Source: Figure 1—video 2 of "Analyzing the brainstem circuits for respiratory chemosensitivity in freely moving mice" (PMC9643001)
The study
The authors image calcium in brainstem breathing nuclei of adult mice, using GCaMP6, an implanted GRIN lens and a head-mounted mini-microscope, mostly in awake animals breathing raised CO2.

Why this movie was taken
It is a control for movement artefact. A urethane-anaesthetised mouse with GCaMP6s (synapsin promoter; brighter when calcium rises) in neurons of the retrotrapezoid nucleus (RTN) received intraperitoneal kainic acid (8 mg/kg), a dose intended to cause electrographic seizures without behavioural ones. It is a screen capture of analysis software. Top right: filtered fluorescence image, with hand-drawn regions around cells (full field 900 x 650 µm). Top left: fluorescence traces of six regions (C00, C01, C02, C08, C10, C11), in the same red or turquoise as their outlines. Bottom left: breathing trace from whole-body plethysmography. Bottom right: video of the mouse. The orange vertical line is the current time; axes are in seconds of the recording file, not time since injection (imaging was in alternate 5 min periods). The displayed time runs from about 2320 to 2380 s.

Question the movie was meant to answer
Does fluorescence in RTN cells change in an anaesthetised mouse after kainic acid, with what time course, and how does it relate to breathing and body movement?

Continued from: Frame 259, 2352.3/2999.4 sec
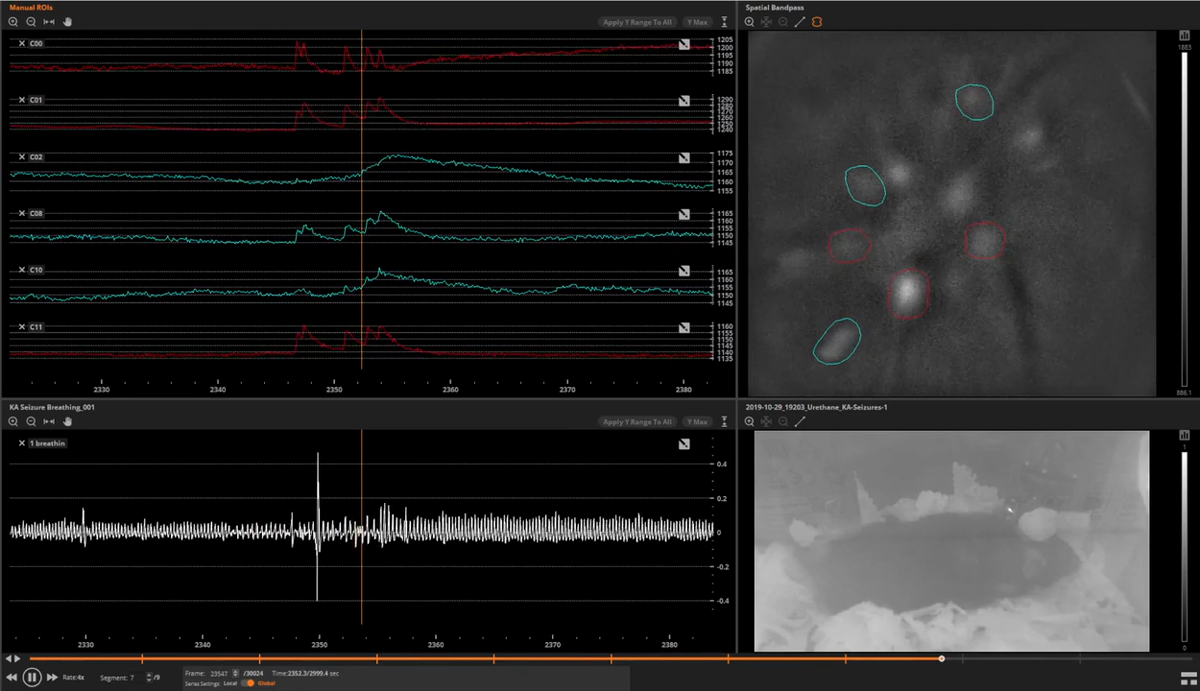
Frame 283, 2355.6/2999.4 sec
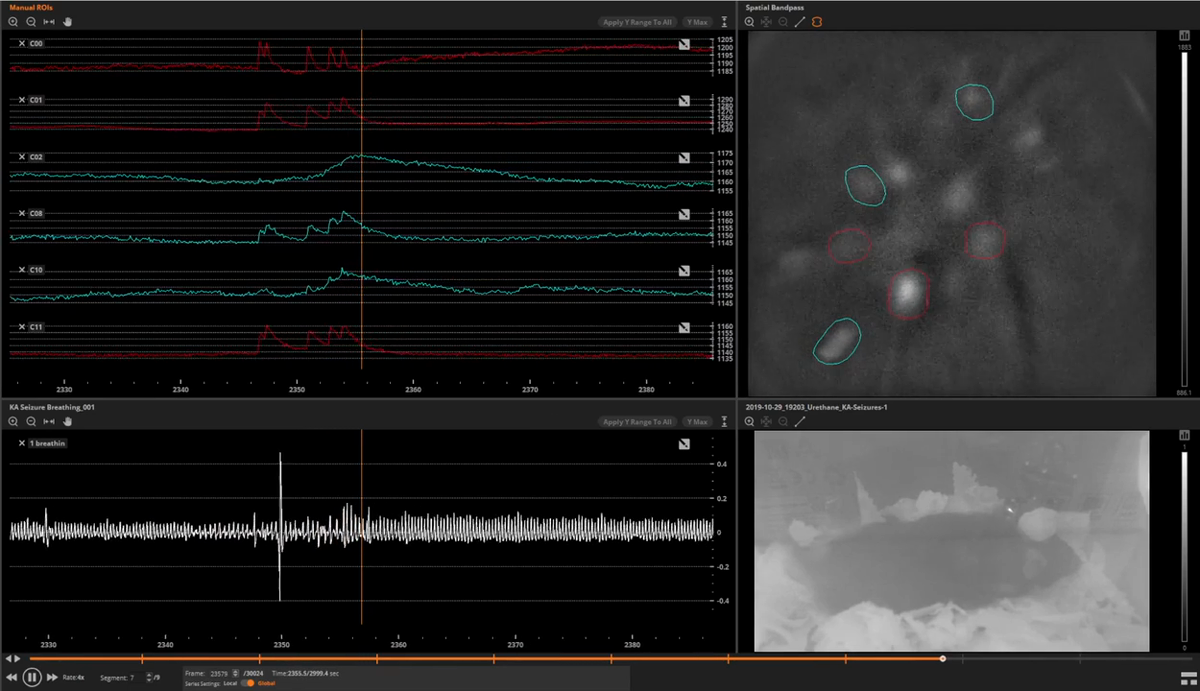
The same RTN neurons fire two more bursts, then their drive stops. GCaMP6s in C00, C01, C08 and C11 rises just before 2353 s and again near 2354 s. The gaps between bursts shorten from about four seconds to two to one, fitting an accelerating, probably seizure-related drive that ends abruptly. C08 and C10 build to their highest levels at the last burst as calcium adds up, whereas C00's peaks become smaller, so the cells do not share one output pattern. C02 climbs smoothly and peaks only around 2355 s, perhaps from slower calcium handling, prolonged firing or out-of-focus tissue.

The body now moves visibly: the back heaves upward near 2352.8 and again from about 2354 s, about twice the usual breathing excursion. The tissue jumps by roughly 7 µm at the first heave, close to the third burst. Correcting for this shift leaves the bursts intact, and bright neighbours that do not burst show no rise, so motion and firing probably share a cause.

Breathing is slowest here, about two breaths a second, until several large breaths begin near 2354 s, during the last burst. Strong breathing then continues as calcium falls in the fast cells. Release, rebound or accumulated carbon dioxide is as plausible as RTN drive.

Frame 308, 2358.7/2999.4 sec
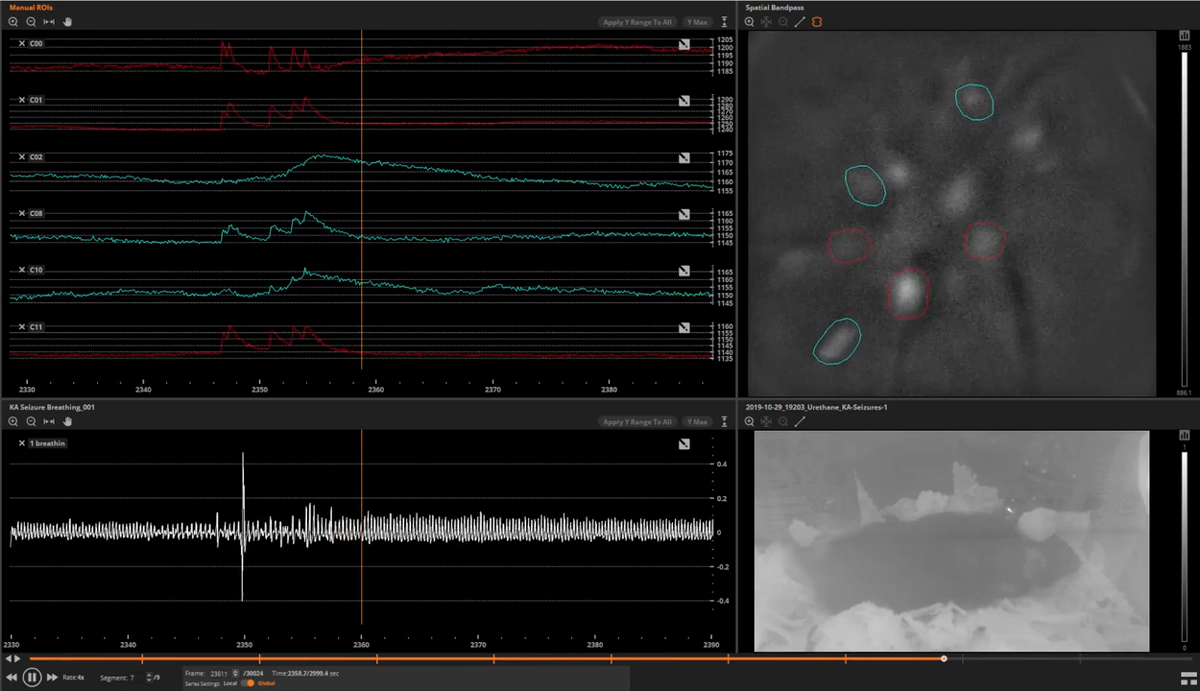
The bout is over: the shared bursting drive does not return, and the RTN neurons clear their calcium at different rates. GCaMP6s in C11 falls smoothly to nearly its pre-bout level within about five seconds of the last peak, and C08 is close. C02 and C10 decline far more slowly. C01 settles flat but above its immediate pre-bout level, by about a fifth of its last burst.

Breathing recovers its rhythm and gains depth. After one last outsized breath near 2356 s, the rate returns to about 3.4 breaths a second and breaths are about 60% larger than just before the bout. None of them adds a step to the falling calcium, so neither respiratory movement nor each breath's drive is evident in these cells.

C00 begins a slow climb as this regular breathing takes hold, and a few unoutlined neurons that did not burst brighten slowly too. Carbon dioxide retained during some twelve seconds of slow breathing could stimulate them and breathing together. Slow changes in focus, after the small tissue offset that came with the bout, could look the same.

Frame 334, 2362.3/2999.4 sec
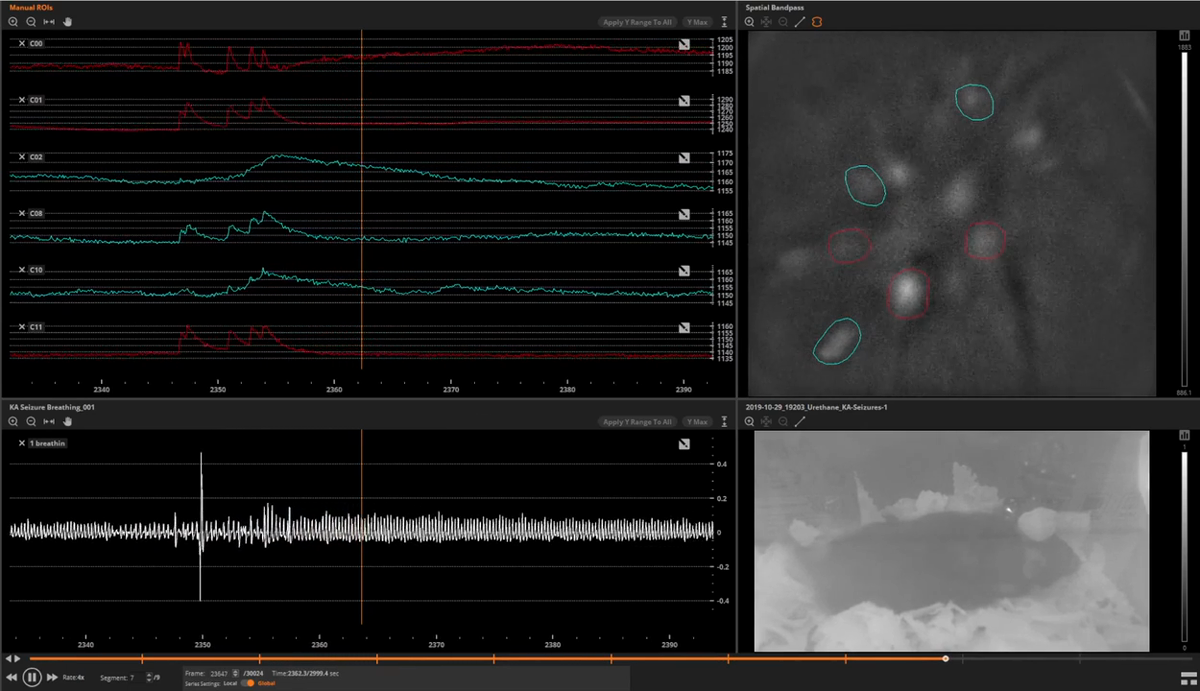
The RTN cells sit in the aftermath of the bout, with no new shared burst through 2362.3 s. GCaMP6s in C01, C08 and C11 stays nearly flat, while C02 and C10 are still falling smoothly about seven to eight seconds after their peaks. C11, carrying the same indicator, cleared within about five seconds, so indicator kinetics alone are unlikely to explain this tail; lingering firing, slower calcium extrusion or blurred neuropil light remain possible.

C00 keeps climbing without steps, unlike its bursts. It is not alone: unoutlined neurons at the upper right and far left of the imaged group, which did not burst, brighten slowly over the same seconds. A slow influence on many cells, such as recovering carbon dioxide drive or a drift in focus, therefore fits better than renewed burst input to C00.

Breathing is regular at about 3.6 breaths a second and still large, while the rise and fall of the back is visible again. The tissue keeps its small offset but is otherwise steady, so gross lateral movement does not account for these opposite slow trends.

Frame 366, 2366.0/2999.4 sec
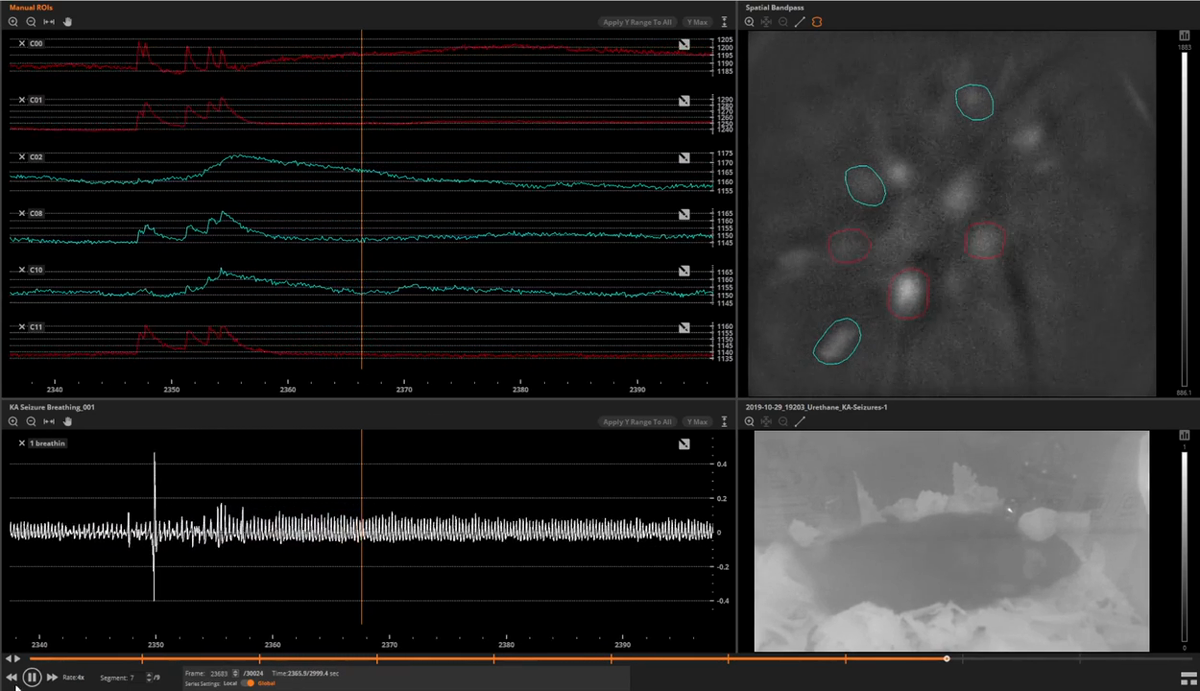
The RTN cells are still recovering separately, with no new shared burst through 2366.0 s. C10 has now returned to about its pre-bout level, roughly 12 s after its peak, while C02 is still falling, with over a third of its rise left to lose. Their tails therefore need not share one source: C10's fits fading input or neuropil signal, whereas C02's suggests slower calcium recovery or firing that dies away gradually.

C00 continues its climb, while C01, C08 and C11 stay flat. Bursting membership during the bout therefore does not predict what a cell does afterwards, since C00 burst with C01 and C11 yet now departs from them.

Breathing is steady at about 3.6 breaths a second, as fast as before the slowing began and still deeper. The rhythm has thus fully recovered its rate about ten seconds after the last burst, while the extra depth persists. Neither its regular cycle nor the tissue's position imposes a common signal on these cells.

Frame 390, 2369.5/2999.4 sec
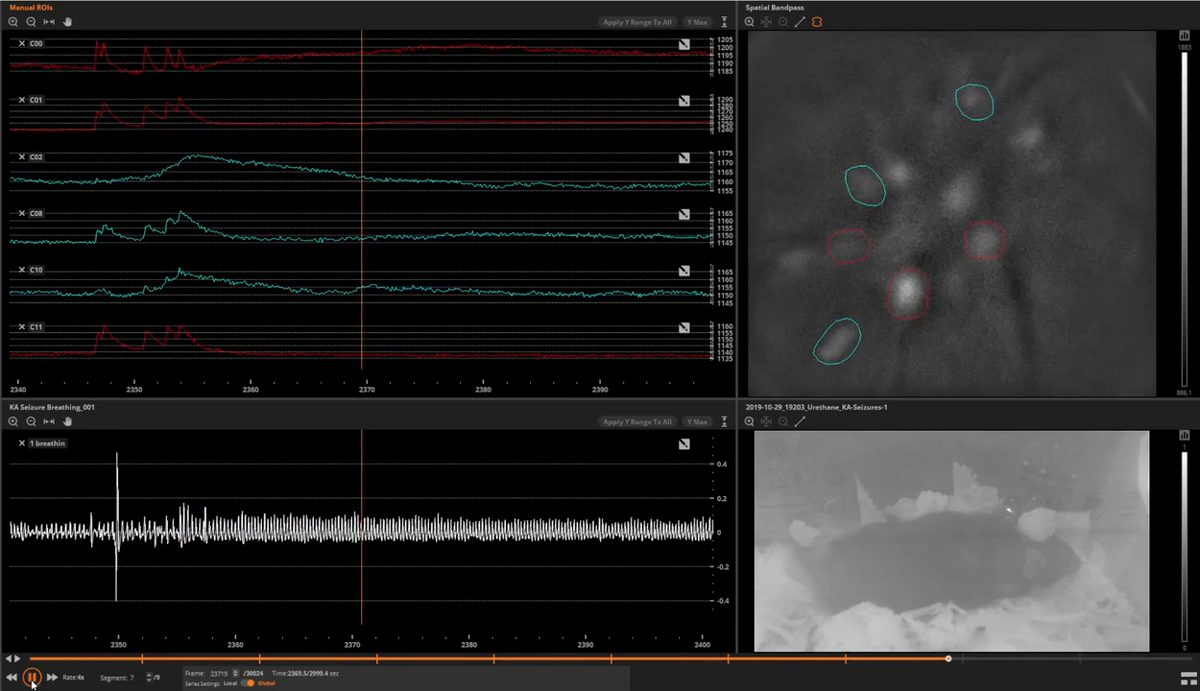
The RTN neurons have nearly finished recovering, and the shared drive stays off through 2369.5 s. C02 has lost most of its rise, some 14 s after its peak, with about a fifth still to go. C01 and C11 stay flat and C00 still creeps upward. C10 starts a small rounded rise without the steep onset of the bursts. C11 and C08 show no matching step and breathing does not change with it, so local activity or neuropil fluctuation is more likely than renewed seizure-related drive.

Breathing holds at about 3.6 breaths a second, and its depth has begun to ease slightly from its level after the bout. The respiratory change therefore outlasts the calcium bursts by many seconds but is already fading. That probably reflects a slow shift in brainstem state, falling carbon dioxide after a spell of deeper breathing, or input from unsampled cells. Breathing movements of the back continue and the tissue stays put.

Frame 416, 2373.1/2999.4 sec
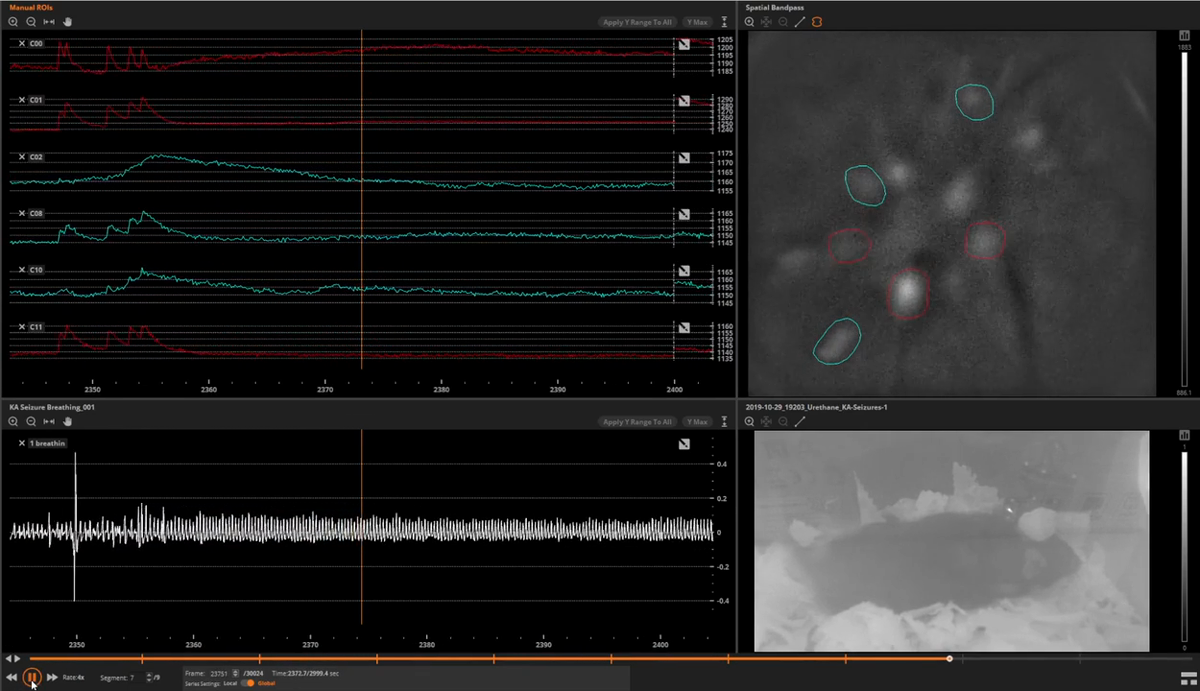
The RTN neurons remain free of shared bursting through about 2373 s. C10's small GCaMP6s rise peaks near 2371 s and begins to fall, taking a few seconds in all. No other cell shows a burst with it, although C01 edges up by a small amount over the same seconds, less than a tenth of its earlier bursts, and stays there. C02 is now almost back at its pre-bout level, so its slow response has run for roughly 20 s in all.

What remains is a gentle upward trend in several cells: C00 most clearly, with C08 beginning to rise and some unoutlined neurons also brighter than before the bout. A trend shared by cells with and without bursts is not an echo of the bursting itself. It could be tonic drive to part of the network or a slow optical change, and this single recording cannot separate them. Breathing stays even at about 3.6 breaths a second.

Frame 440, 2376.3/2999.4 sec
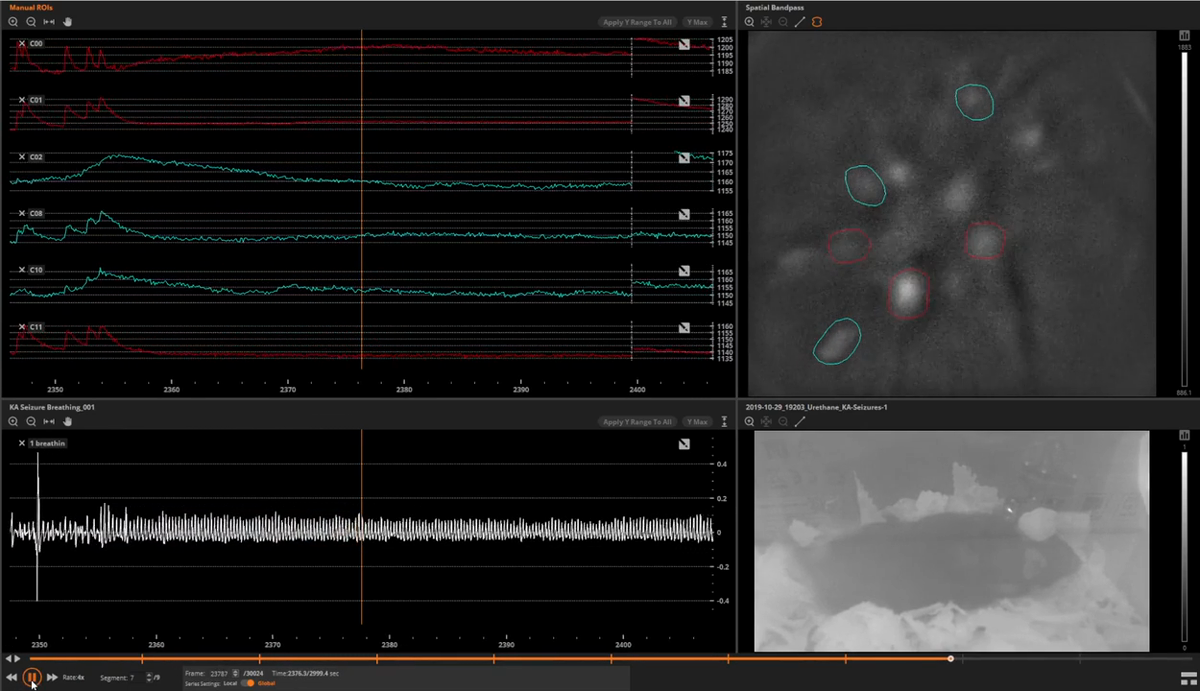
The RTN neurons have settled after the bout, with no shared burst through 2376.3 s. GCaMP6s in C01 and C11 is flat, C02 has levelled near its pre-bout value, and C10's small rise is ending. C00's climb is slowing towards a plateau, and C08 now lies a few units above its pre-bout level, a gradual rise with no burst-like step.

Breathing stays even at about 3.6 breaths a second and still deeper than just before the bout, but the excess is shrinking: peak-to-trough size has come down by about a tenth from its level around 2360 s. The bursting cells recovered long before this, so their calcium does not set breath size. A slowly decaying brainstem state, or carbon dioxide returning to normal after the slow spell, would fit better, and unsampled neurons could carry it.

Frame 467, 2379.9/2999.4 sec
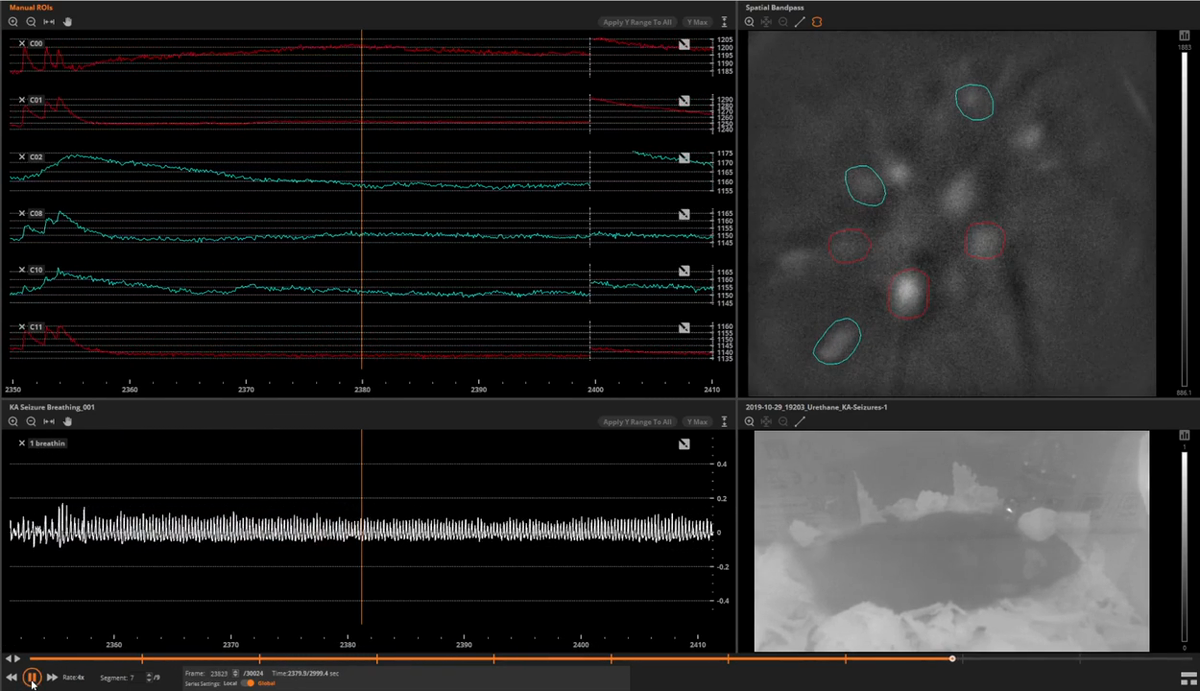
The RTN neurons end the clip without any return of the shared bursts: through 2379.9 s GCaMP6s in C01 and C11 stays flat, C10 fluctuates near baseline, and C00's slow climb reaches its plateau. C02 has settled slightly below its pre-bout value, fitting recovered calcium plus a downward drift, and C08 has drifted up. Breathing runs at about 3.6 breaths a second, still deeper than before the bout but easing.

Across the minute, the answer is a discrete episode. After kainic acid, C00, C01, C08, C11 and an unoutlined neighbour burst four times in about eight seconds at shortening intervals, probably through seizure-related input, while C02 and C10 responded more slowly. The bout was not motionless: the tissue shifted by a few micrometres at the first and third bursts, and the back heaved during the last two. The bursts survive correction for these shifts, differ between neighbours and decay over seconds, so motion accompanies them but explains them poorly. Breathing slowed before the bursts and deepened as they ended, so RTN calcium was not its simple driver. Without a brain electrical recording or an uninjected control here, the seizure origin remains an inference.

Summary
The RTN contains CO2/H+-responsive neurons that excite breathing circuits [PMC11376338]; the synapsin-driven GCaMP6s reports calcium in labelled neurons, not only chemosensory ones. From 2320 to about 2346.6 s, the six cells showed only slow drift under urethane. Breathing slowed first, from about 3.5 to 2.5 breaths a second at about 2341 s, with little change in breath size. C00, C01, C11 and, more weakly, C08 then rose together just before 2347, 2351 and 2353 s, and again near 2354 s, and an unoutlined neuron beside C08 joined them. Their steep rises and slower decays fit synchronous spike bursts, probably driven by seizure activity. C10 took small steps on a gradual climb, and C02 rose smoothly to a peak near 2355 s. The fast bursts cleared within about five seconds, whereas C10 recovered by about 2366 s and C02 by about 2373 s. Large breaths began near 2354 s; breathing then returned to about 3.6 breaths a second and was about 60% deeper than just before the bout, easing to about 30% by 2380 s. C00, C08 and some non-bursting cells brightened slowly afterwards. No shared burst returned by 2379.9 s.

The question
Largely answered for fluorescence, less so for cause. Fluorescence does change: four outlined cells show four transients within about eight seconds, and two respond more slowly. The mouse and tissue are not motionless. Landmarks shift by roughly 4 µm at the first burst and 7 µm near the third, settling about 1.5 µm from their start, and the back heaves during the last two bursts. In-plane motion still explains the signal poorly. The bursts remain after correction for the shift; the shift alone would change the bursting cells by at most about a sixth of their first rise; bright neighbours do not burst; and the second burst is as strong with little displacement. A brief change of focus is excluded less directly. In the paper's GFP control, an awake mouse, fluorescence changes are mostly brief dips shared by several cells, unlike these stepped rises with slow decays. The largest breathing deflection adds no calcium step. Breathing slows about five seconds before the bursts and deepens as they end, so RTN calcium does not simply drive it. The two time axes differ by about 1.25 s, so sub-second order is uncertain. Kainic acid as the cause is inferred, because this clip has no EEG, pre-injection baseline or vehicle control.

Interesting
1. Four cells burst at intervals shortening from about four seconds to two to one, then stop, and the body moves with some of the bursts. One seizure drive could reach RTN and motor circuits together, or a local brainstem network could discharge. The pattern is clear, but it is one episode. Simultaneous hippocampal, medullary and muscle recordings in several mice would test the source.

2. C02 and C10 rise and recover slowly. They could be a different cell type, fire for longer or clear calcium slowly; blurred neuropil light is also possible. I am moderately sure the difference is real and unsure of its cause. Neuropil subtraction, two-photon imaging and staining for Phox2b and GFAP would help.

3. Breathing slows for about twelve seconds, then is deeper for at least 25 s. Seizure input might suppress the rhythm generator, as amygdala seizures can suppress breathing in patients [PMC10721319], followed by rebound or CO2-driven recovery. Brain-state switches under urethane change mean breath period by only about a tenth in mice [PMC3728022], less than the 40% seen here. Both respiratory changes are clear; the mechanism is not. Recording preBötzinger activity and blood gases, or silencing RTN during seizures, would separate these.

